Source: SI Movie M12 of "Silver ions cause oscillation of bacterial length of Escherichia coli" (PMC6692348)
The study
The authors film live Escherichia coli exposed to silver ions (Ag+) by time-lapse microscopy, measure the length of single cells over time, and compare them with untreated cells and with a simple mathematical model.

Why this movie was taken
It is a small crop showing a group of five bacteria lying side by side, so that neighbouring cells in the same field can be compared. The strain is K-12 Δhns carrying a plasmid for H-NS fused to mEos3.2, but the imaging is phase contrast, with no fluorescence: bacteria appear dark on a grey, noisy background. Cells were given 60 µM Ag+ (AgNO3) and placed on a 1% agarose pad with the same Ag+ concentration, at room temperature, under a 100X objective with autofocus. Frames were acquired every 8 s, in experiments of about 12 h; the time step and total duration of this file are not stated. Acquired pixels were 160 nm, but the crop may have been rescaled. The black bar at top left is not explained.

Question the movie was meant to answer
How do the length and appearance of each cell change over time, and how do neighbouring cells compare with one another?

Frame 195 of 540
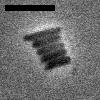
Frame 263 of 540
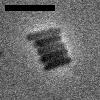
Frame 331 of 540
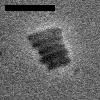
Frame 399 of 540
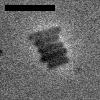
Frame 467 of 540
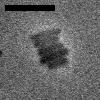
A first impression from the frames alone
Brief lengthening with paling comes before retraction. Frames: the long cell gains about 8% and the second about 7% as they pale, then both retract below their earlier length; the fourth gains 7-10% late, pales slightly and only begins to relax; the last cell is 4-5% longer shortly before it collapses. The same order in separate cells at different times is not explained by one focus event. Inference: a membrane that loses ion control first may admit water and swell the cell, then leak larger solutes and lose turgor. If real, a short elongation would be an early sign of failure and could be mistaken for growth.

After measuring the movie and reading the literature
Some silver-treated bacteria lengthen while turning pale
In one cluster of silver-treated E. coli, three of five cells made seven quick lengthening steps of 4-9% and turned paler at the same time in all seven, but none of 27 similar steps in separate treated cells came with such paling, so water uptake is possible but untested and lengthening is not a reliable sign of coming failure.

What went against the finding. The proposed order, lengthening then paling then retraction, does not hold. In the seven fast lengthening steps of this movie the two changes coincide, paling if anything slightly first, and only two of the five that could be followed for 100 frames ended more than 4% shorter. No dye, cytosolic marker or osmotic test exists, and the width of the cluster did not visibly rise, so the cause is untested.

What is seen. Five touching E. coli in 60 uM Ag+ were remeasured with pole fits that do not depend on darkness. The reported peaks are real: about +9% in cell 1 near frame 220, +10% in cell 2 near 325, +8% in cell 4 at 464-479, against an error of 0.2-0.4 px; fading alone does not produce them. Cell 5 mainly regains an earlier length; cell 3 has no peak. All seven fast rises, in three of five cells, came with 5-31% paling, and random time shifts never gave seven of seven in 20,000 draws. The reverse is not true: only 6 of 21 palings came with more than 4% lengthening, two with marked shortening.

Does it repeat? In 19 isolated cells of M1 and M2, none of 27 equally fast rises paled by more than 5%, and 3 of 24 were followed by net shrinkage. In nine of the 19, contrast fell while the cell shortened, against simple dilution. Peaks do come before collapse in M8 and in one M2 cell, but three other collapsers only matched earlier maxima. M7 swings as far without failing; the untreated M13 cell grows. A length peak is not a warning sign.

Reading. For these seven events, water uptake with dilution is the leading explanation (about 45%): both poles move outward and three 10-13% palings are about the size expected, while the 20% and 31% steps need leakage too (inference). Ordinary oscillation, plasmolysis relief and tilt remain open. Neighbour haloes are measurable but act with the opposite sign.

Source and literature. Fig. 2A plots and labels a peak just before collapse; the passages read do not discuss it, and M12 is cited only for asynchrony. Figures 1-4 and S1 were viewed and show no contrast trace. The nearest opened result is 5-10% swelling before inner-membrane failure under complement. What is left as new is the paired lengthening and paling under Ag+, in three cells of one cluster.

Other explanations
1. The paper's unspecific length oscillation, in which any collapse is preceded by some local maximum (about 30%). For: 27 isolated rises without paling, only 3 of 24 followed by net shrinkage >4%. Against: 7 of 7 pairing in M12 (0 of 20,000 shifts); M8 peak z 7.5.
2. Plasmolysis relief or outflow of dense cytoplasm to the poles, so the dark outline fills the envelope (about 12%). For: would lengthen and pale at once with little widening. Against: cell 4 ends 12% above its starting length; no envelope marker to test it.
3. Tilt or local focus of a single cell (about 8%). For: reversible events; unequal pole motion in several; contrast falls on shortening in isolated cells, so focus may matter. Against: 9% needs about 23 degrees of tilt; three permanent steps; width follows length with slope mostly 0.05-0.18 where blur alone would give about 1.
4. Neighbour halo cross-talk (about 4%). Present: cell 3 darkens 15% and cell 2 8.5% while neighbours pale. This is the opposite sign to the effect, but it contaminates contrast values; cells 1, 2 and 5 all pale in f280-326.
5. Threshold artefact (<1%): free-plateau fits and simulated fade.

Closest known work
Nearest opened: PMC11612287 (passages): complement-treated E. coli gain 5-10% in size (height) immediately before inner-membrane permeation, attributed to turgor on a weakened envelope. Same: modest swelling linked to failure. Differs: agent; height not length; stiffness plateaus after death rather than retraction.
PMC6692348 (source, opened): oscillation, shrinkage, a pre-collapse peak in Fig. 2A; no contrast analysis found.
PMC5509375 (passages): LL-37, length falls at outer- and inner-membrane permeabilisation, 'presumably due to loss of osmolytes'; no prior lengthening in the passages read.
PMC13420454 (passages): peptides, growing cells aligned to maximum length before abrupt shrinkage.
PMC3869158 (passages): hypo-osmotic water entry, leak or burst in seconds.
PMC8372035 (passages): beta-lactam bulging and swelling before lysis.
PMC8418109: abstract opening in search only.
Left as new: simultaneous lengthening and paling steps under Ag+, in 3 cells of one cluster; not found in 10 searches.

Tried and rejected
Fixed-threshold lengths failed in pale cell 1 after f437 and the first edge fits mis-locked there and hit a bound in cell 4; replaced in a check. Stack width as a swelling test: no clear rise. MOESM8 opened expecting M8 was M7. M7 and M8 are clipped to black inside cells (3-4% of pixels <=1), so their contrast was not used. End-tracking of other clusters showed retraction with fading, no clear paired steps, judged by eye. Converse paling test, event-shift null and contrast during isolated shortening added at review; the first and third weaken the swelling reading. Not opened: M3, M4-M6, M9-M11, M14.

